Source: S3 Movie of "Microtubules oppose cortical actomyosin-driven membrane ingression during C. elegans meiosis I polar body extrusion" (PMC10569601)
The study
The authors film live C. elegans oocytes to ask whether microtubules near the cell surface, and kinetochore proteins that also occur away from the spindle (KNL-1, BUB-1, CLS-2), affect the cell membrane during meiosis I, when chromosomes are normally expelled into a polar body.

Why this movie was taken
It compares membrane behaviour across conditions in oocytes dissected out of the worm. Cyan is GFP::PH (plasma membrane, single central plane); magenta is mCherry::H2B (chromosomes, projection of five planes). Labelled panels, left to right: row 1 control, knl-1(RNAi), bub-1(RNAi); row 2 cls-2(or1948) null mutant, klp-7(RNAi), zyg-9(RNAi); row 3 nocodazole (destabilises microtubules), cls-2 with klp-7(RNAi), cls-2 with zyg-9(RNAi); row 4 taxol (stabilises microtubules). KLP-7 and ZYG-9 are microtubule regulators. The methods give 10 s between images and 1 µm between planes. No clock is printed; the scale bar is unlabelled (10 µm in the matching figures). Panels are black by the last frame except nocodazole, probably because clips differ in length.

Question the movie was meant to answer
How do the oocyte membrane and chromosomes behave during anaphase B in each condition?

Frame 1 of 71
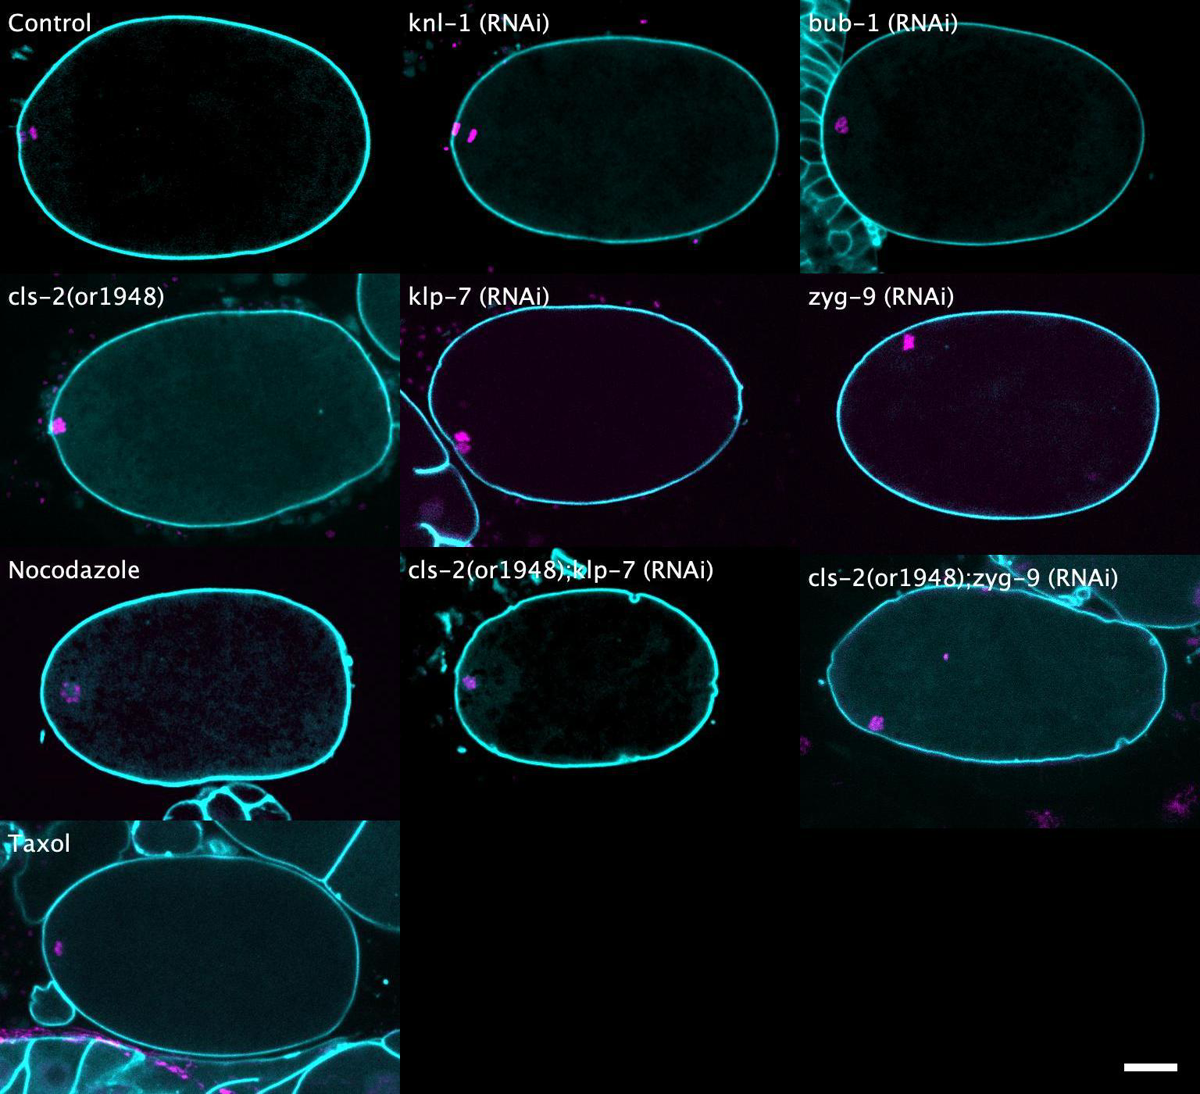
Each oocyte is dividing very unequally: in meiosis I a small acentrosomal spindle sits against the cortex, separates homologous chromosomes, and normally sends one set into a tiny polar body. In earlier C. elegans work, actomyosin contractility at anaphase causes shallow furrows over much of the oocyte, while a contractile ring beside the spindle pinches around the outer set. CLS-2 (CLASP) stabilises microtubules and is known to restrain this furrowing. The panels test whether cortical microtubules and KNL-1, BUB-1 and CLS-2 set the membrane's resistance to contraction.

The control and knl-1(RNAi) oocytes have already segregated chromosomes into two sets, the outer one against the membrane, so anaphase is under way. The bub-1(RNAi), cls-2 and taxol oocytes hold a single compact cluster near the cortex, and klp-7(RNAi) has two touching lobes. Nocodazole leaves chromosomes loosely scattered, as expected without a functional spindle. In both zyg-9(RNAi) oocytes the chromosomes lie along the side, suggesting mispositioned spindles.

Most membranes are smooth, so strong contraction has not begun, although both double-depleted oocytes already have small notches. Clips may start at different stages, and projected chromosomes can appear closer to the single-plane membrane than they are.

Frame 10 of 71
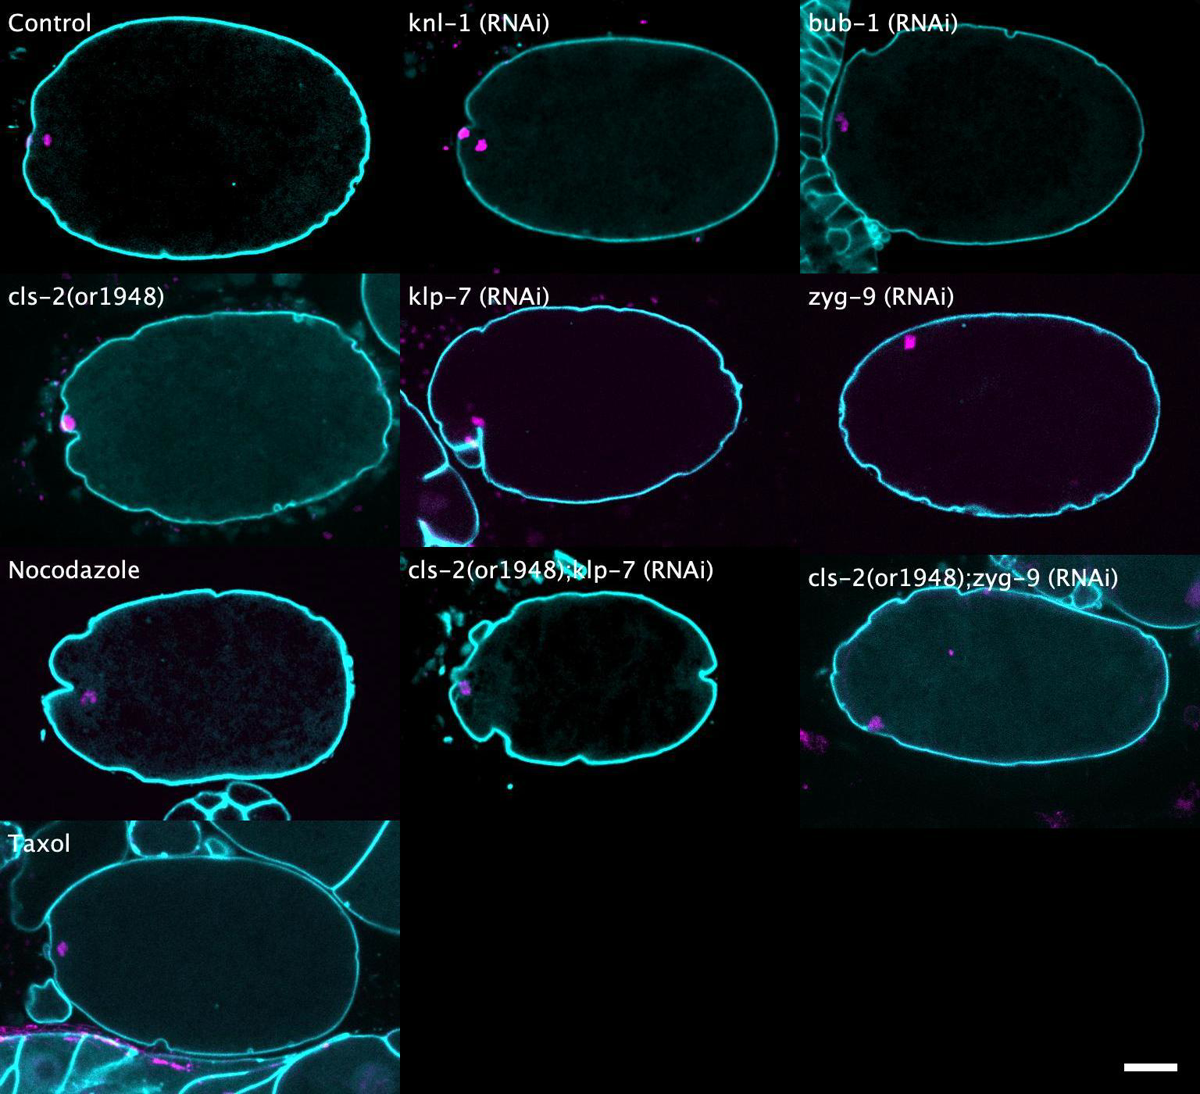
Cortical contractility has switched on across most conditions within about 90 s, if each frame is one 10 s image. The control oocyte flattens at its spindle end and ripples along its sides and far end, the global furrowing expected at anaphase. Depleting knl-1 leaves a local dent beside the outer chromosome set and little furrowing elsewhere so far. cls-2 mutants furrow widely, with one furrow beside their still unseparated chromosomes, and cls-2;klp-7 oocytes fold more deeply at both ends, consistent with weaker resistance to actomyosin.

Nocodazole is most informative: one deep furrow forms rapidly beside the chromosomes, which shift inward, while the remaining membrane stays comparatively smooth. Focused ingression therefore probably does not need an intact spindle; a chromatin-derived cue is one possibility. In klp-7(RNAi), a membrane-bounded pocket forms where the outer lobe meets the cortex, and a furrow from it reaches the inner lobe. The outer lobe overlaps the pocket's inner wall, so the projection does not show which side it lies on. Taxol shows only small notches and a small bud of membrane just beyond its chromosomes.

The early cls-2;zyg-9 notches have largely relaxed, so they did not mark committed ingression.

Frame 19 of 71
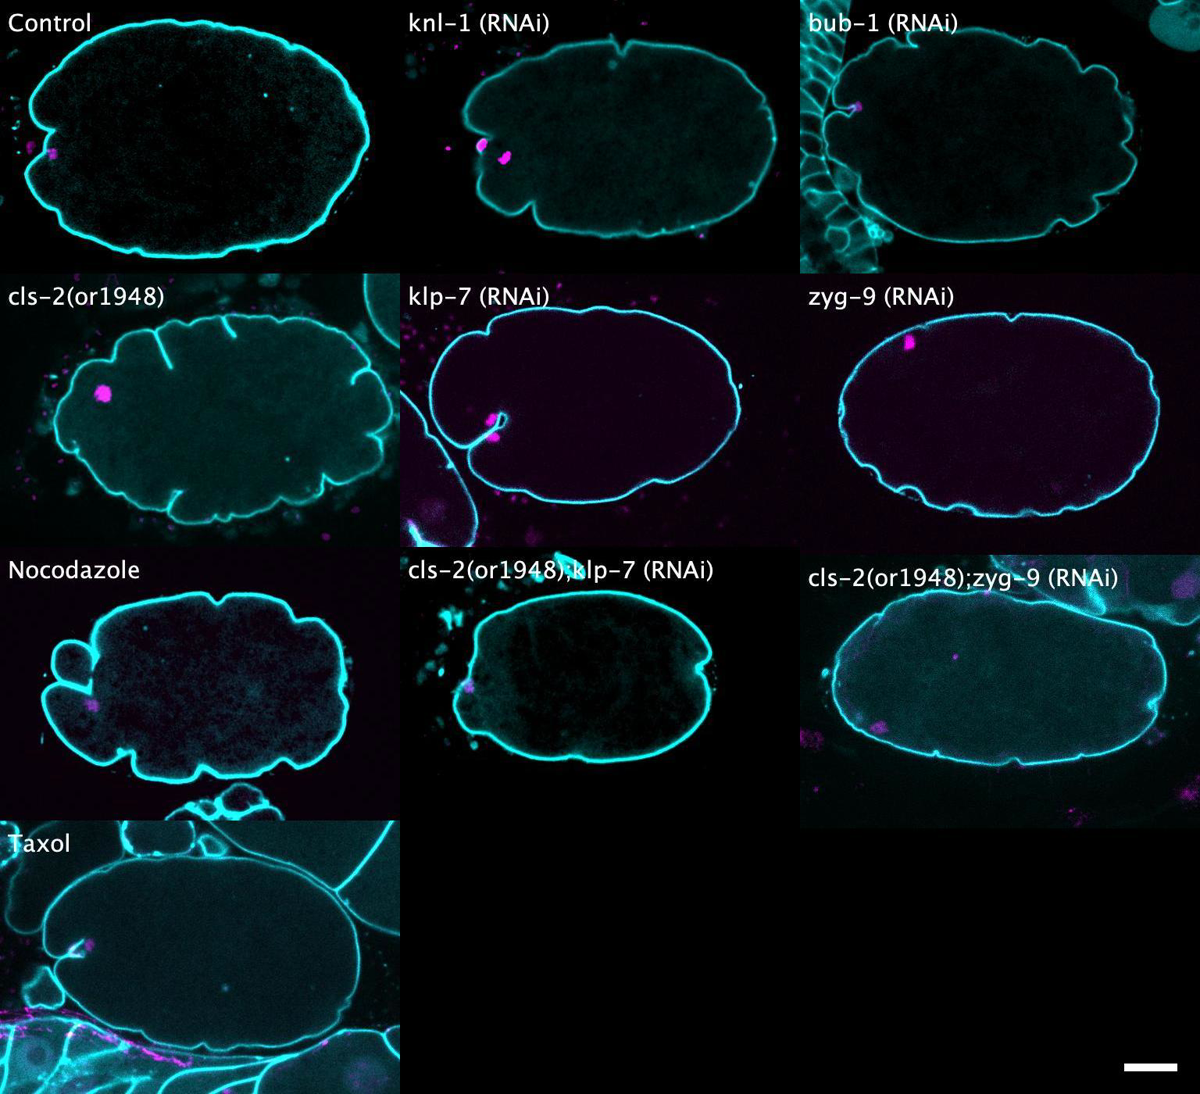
The control oocyte has pushed its outer chromosome set out through the cortex. By about 120 s the membrane runs between the two sets, and the outer one now lies in the mouth of the furrow, outside the continuous membrane and about 4.5 µm from the inner set. This is probably the first polar body, although its own membrane is not resolved in this plane. The far-end ripples weaken meanwhile.

Taxol's chromosomes also part: a second set appears inside a membrane bud at the cortex, about 3 µm from the inner set. The surrounding cortex then folds in and carries the bud to the tip of a narrow ingression, while the rest of the cortex stays fairly smooth.

cls-2 and bub-1 oocytes scallop widely. In bub-1, one furrow also reaches the elongated chromosome mass by about 130 s and follows it inward. In cls-2, thin, deep furrows cut in far from the spindle; its furrow beside the chromosomes draws inward and then regresses, leaving the unseparated mass inside, so extrusion is probably failing. knl-1 furrowing has spread to its sides.

Nocodazole now furrows globally too, and its deep furrow rounds off a lobe lacking chromosomes, so ingression is uncoupled from chromosome capture. In klp-7, the pocket collapses and the ingression comes to lie between the two lobes. The side folds of cls-2;klp-7 relax, while both zyg-9 conditions furrow only shallowly and their chromosomes hardly move.

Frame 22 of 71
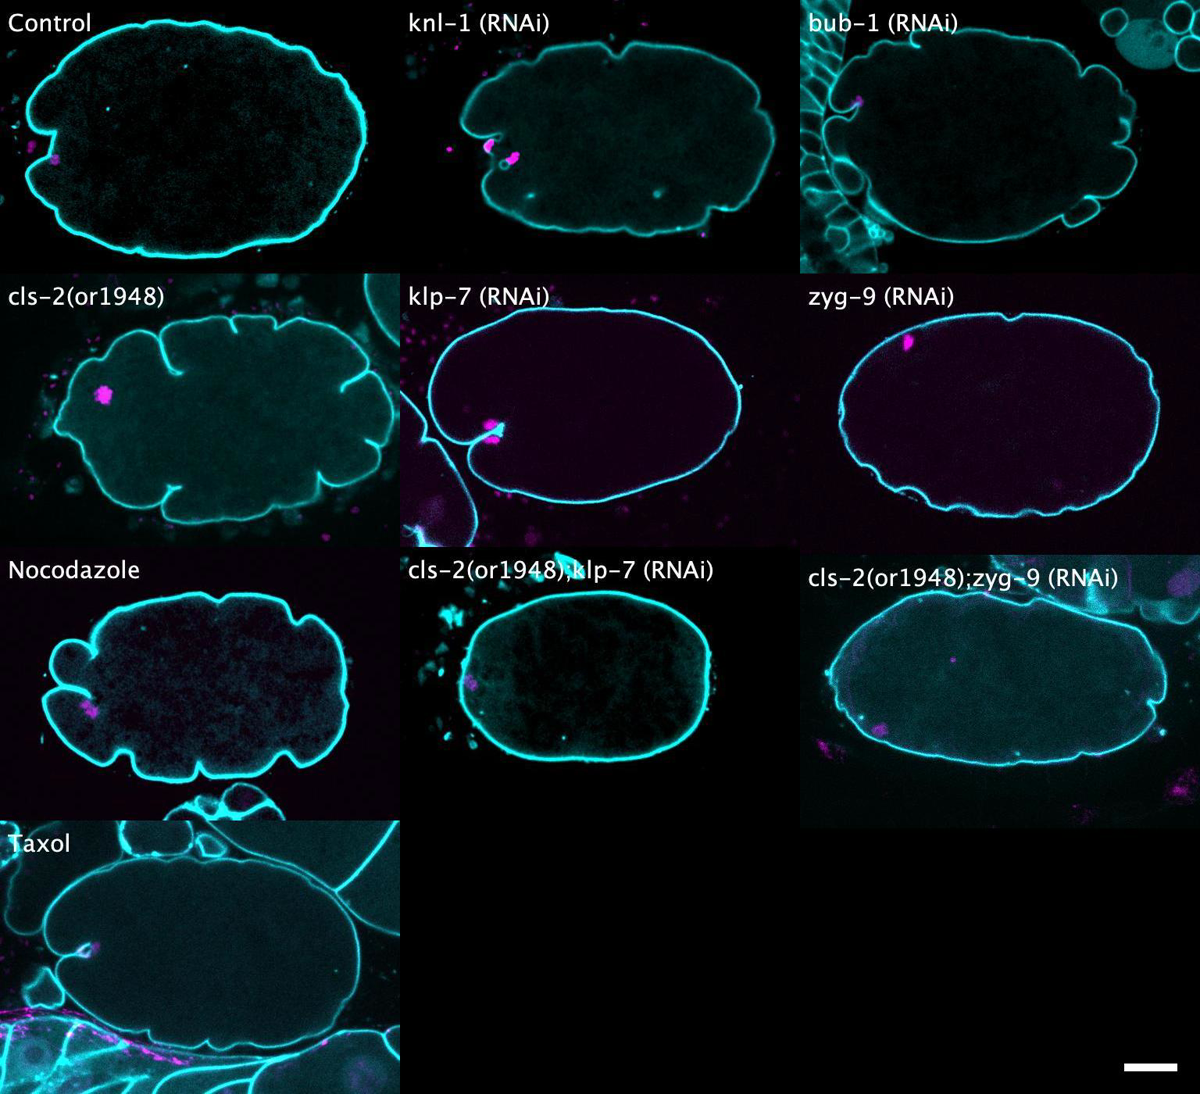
The cortex is now sorting its furrows into those that persist and those that let go. In cls-2;klp-7 oocytes, the folds at both ends vanish within about 30 s and the cell rounds up with its chromosomes still inside. Contractility has probably fallen before a polar-body ring could close. cls-2 alone does the opposite: shallow scallops give way to fewer, long infoldings far from the chromosomes, which remain one mass, now away from any furrow.

bub-1 oocytes constrict lobes at the far end, one nearly enclosed in this plane, so strong contraction is not confined to the spindle side. The nocodazole lobe instead reopens at its neck, so it had not pinched off. In klp-7, the open membrane loop at the ingression tip collapses between the flanking chromosome lobes; in knl-1, a small membrane ring appears beside the inner set, perhaps the tip of the deepening furrow.

Control, taxol and both remaining zyg-9 conditions change little.

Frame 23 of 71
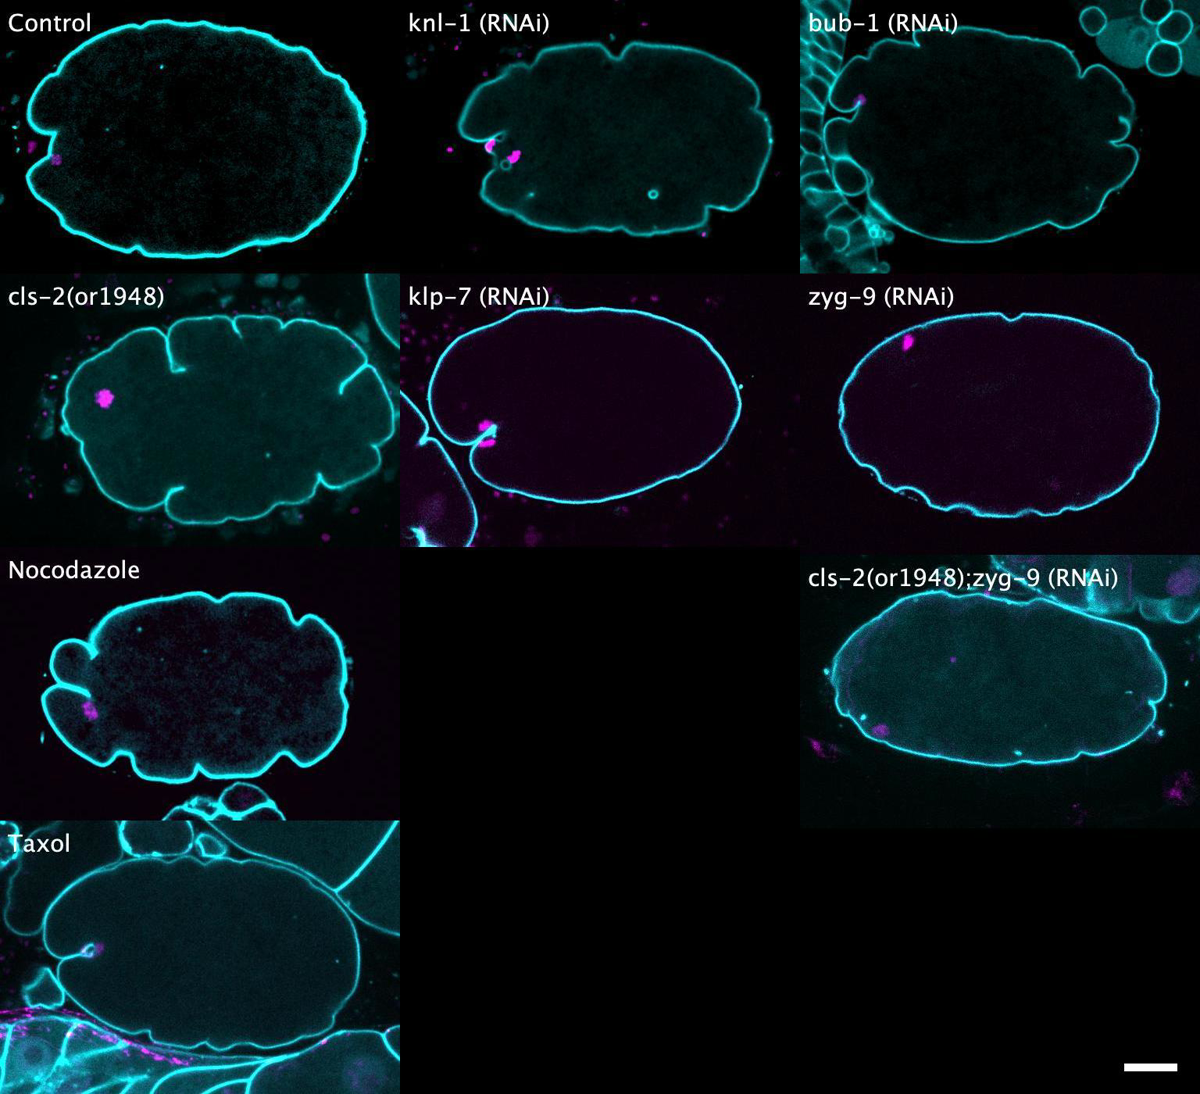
Over this 10 s step, individual furrows reverse or tighten while chromosome positions barely change, so cortical tension is being redistributed faster than the chromosomes move. In bub-1 oocytes, the nearly enclosed lobe at the far end opens back into a gentle bulge. That constriction was therefore not a committed pinch, although its furrow could also have partly left the single plane.

In the cls-2 mutant, the pointed membrane at the spindle end rounds off as the walls of a nearby side furrow come together into a thin infolding. Local pull at the tip has probably eased while contraction continues elsewhere, and the single chromosome mass stays inside, away from any furrow.

The klp-7 ingression still lies between its two chromosome lobes, and control, taxol, nocodazole and zyg-9 change little.

The cls-2;klp-7 clip has ended; its chromosomes were still inside in its last image, which suggests failed extrusion within the recorded period.

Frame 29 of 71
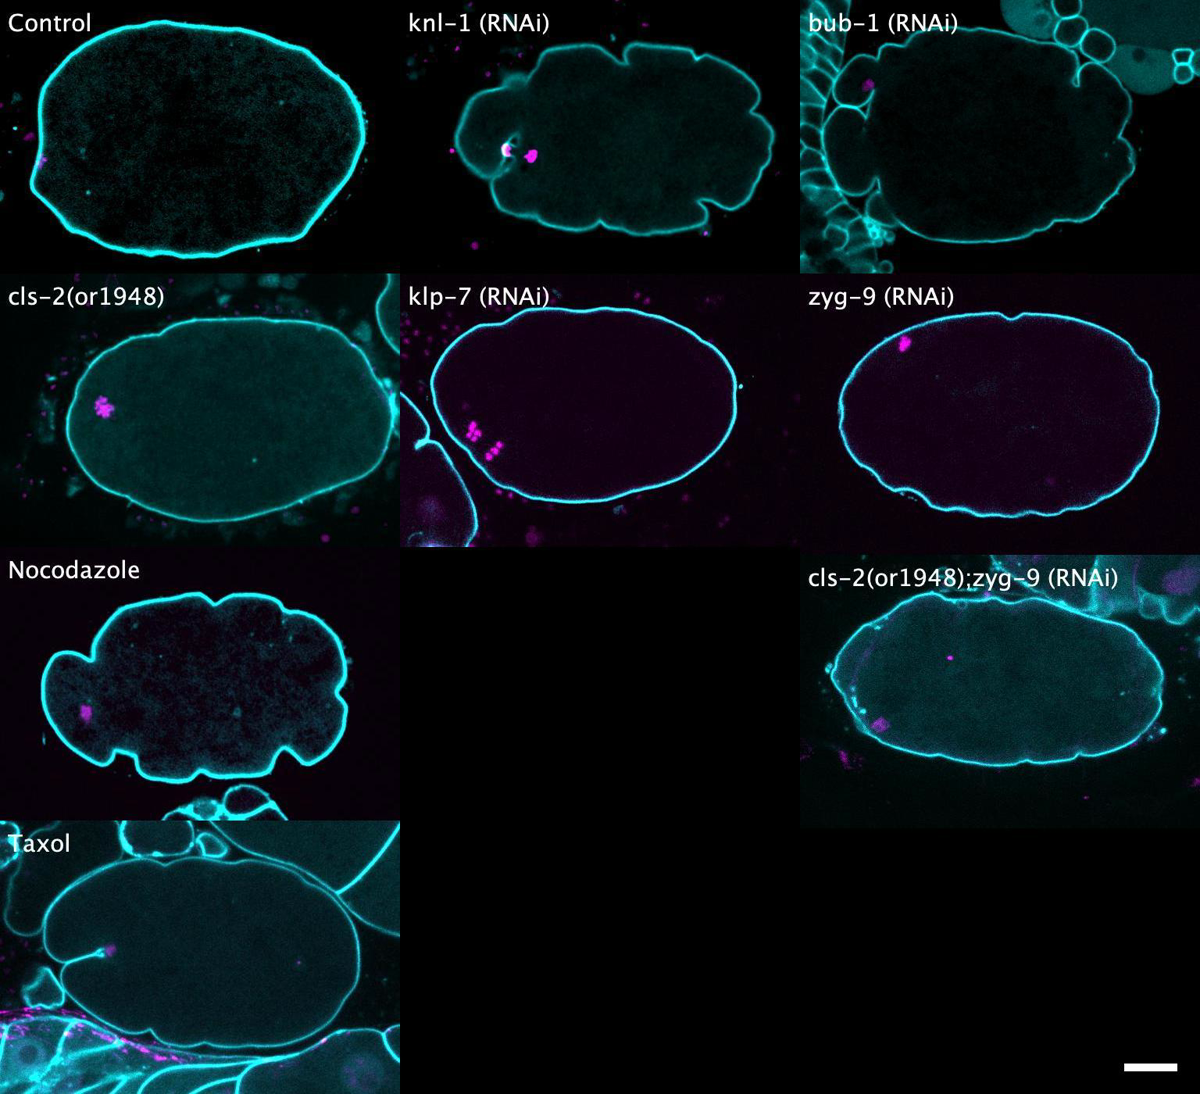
Contractility is ending at different times, and the release separates successful extrusion from failure. The control furrow flattens, yet the outer set stays outside the restored membrane, about 5 µm from an inner set that now lies against the inside of the cortex. Its extrusion therefore holds as the cortex relaxes.

In cls-2, the long infoldings open within about 30–40 s and the oocyte becomes nearly smooth. Its single chromosome mass stays inside, loosening into distinct bodies, so even deep folds were reversible, probably through a drop in actomyosin tension across the whole cortex. klp-7 fails differently: its furrow retreats from between the two sets, which loosen into separate bodies lying side by side inside the membrane. Segregation therefore succeeded without extrusion. Nocodazole's cleft also opens, merging its empty lobe with the one holding chromosomes, while furrows elsewhere persist.

In knl-1, both sets move about 3 µm inward together, staying about 5 µm apart, while a lobe of cortex swings across the furrow's mouth. The outer set is buried beneath it, cupped by membrane. A polar body may be forming internally, though closure is unproven in one plane. In taxol, the loop at the ingression tip closes and the outer set's signal vanishes within about 40 s, leaving the inner set at the tip. The outer set may have left the imaged planes, so its fate is unclear. bub-1 still furrows deeply, and zyg-9 barely changes.

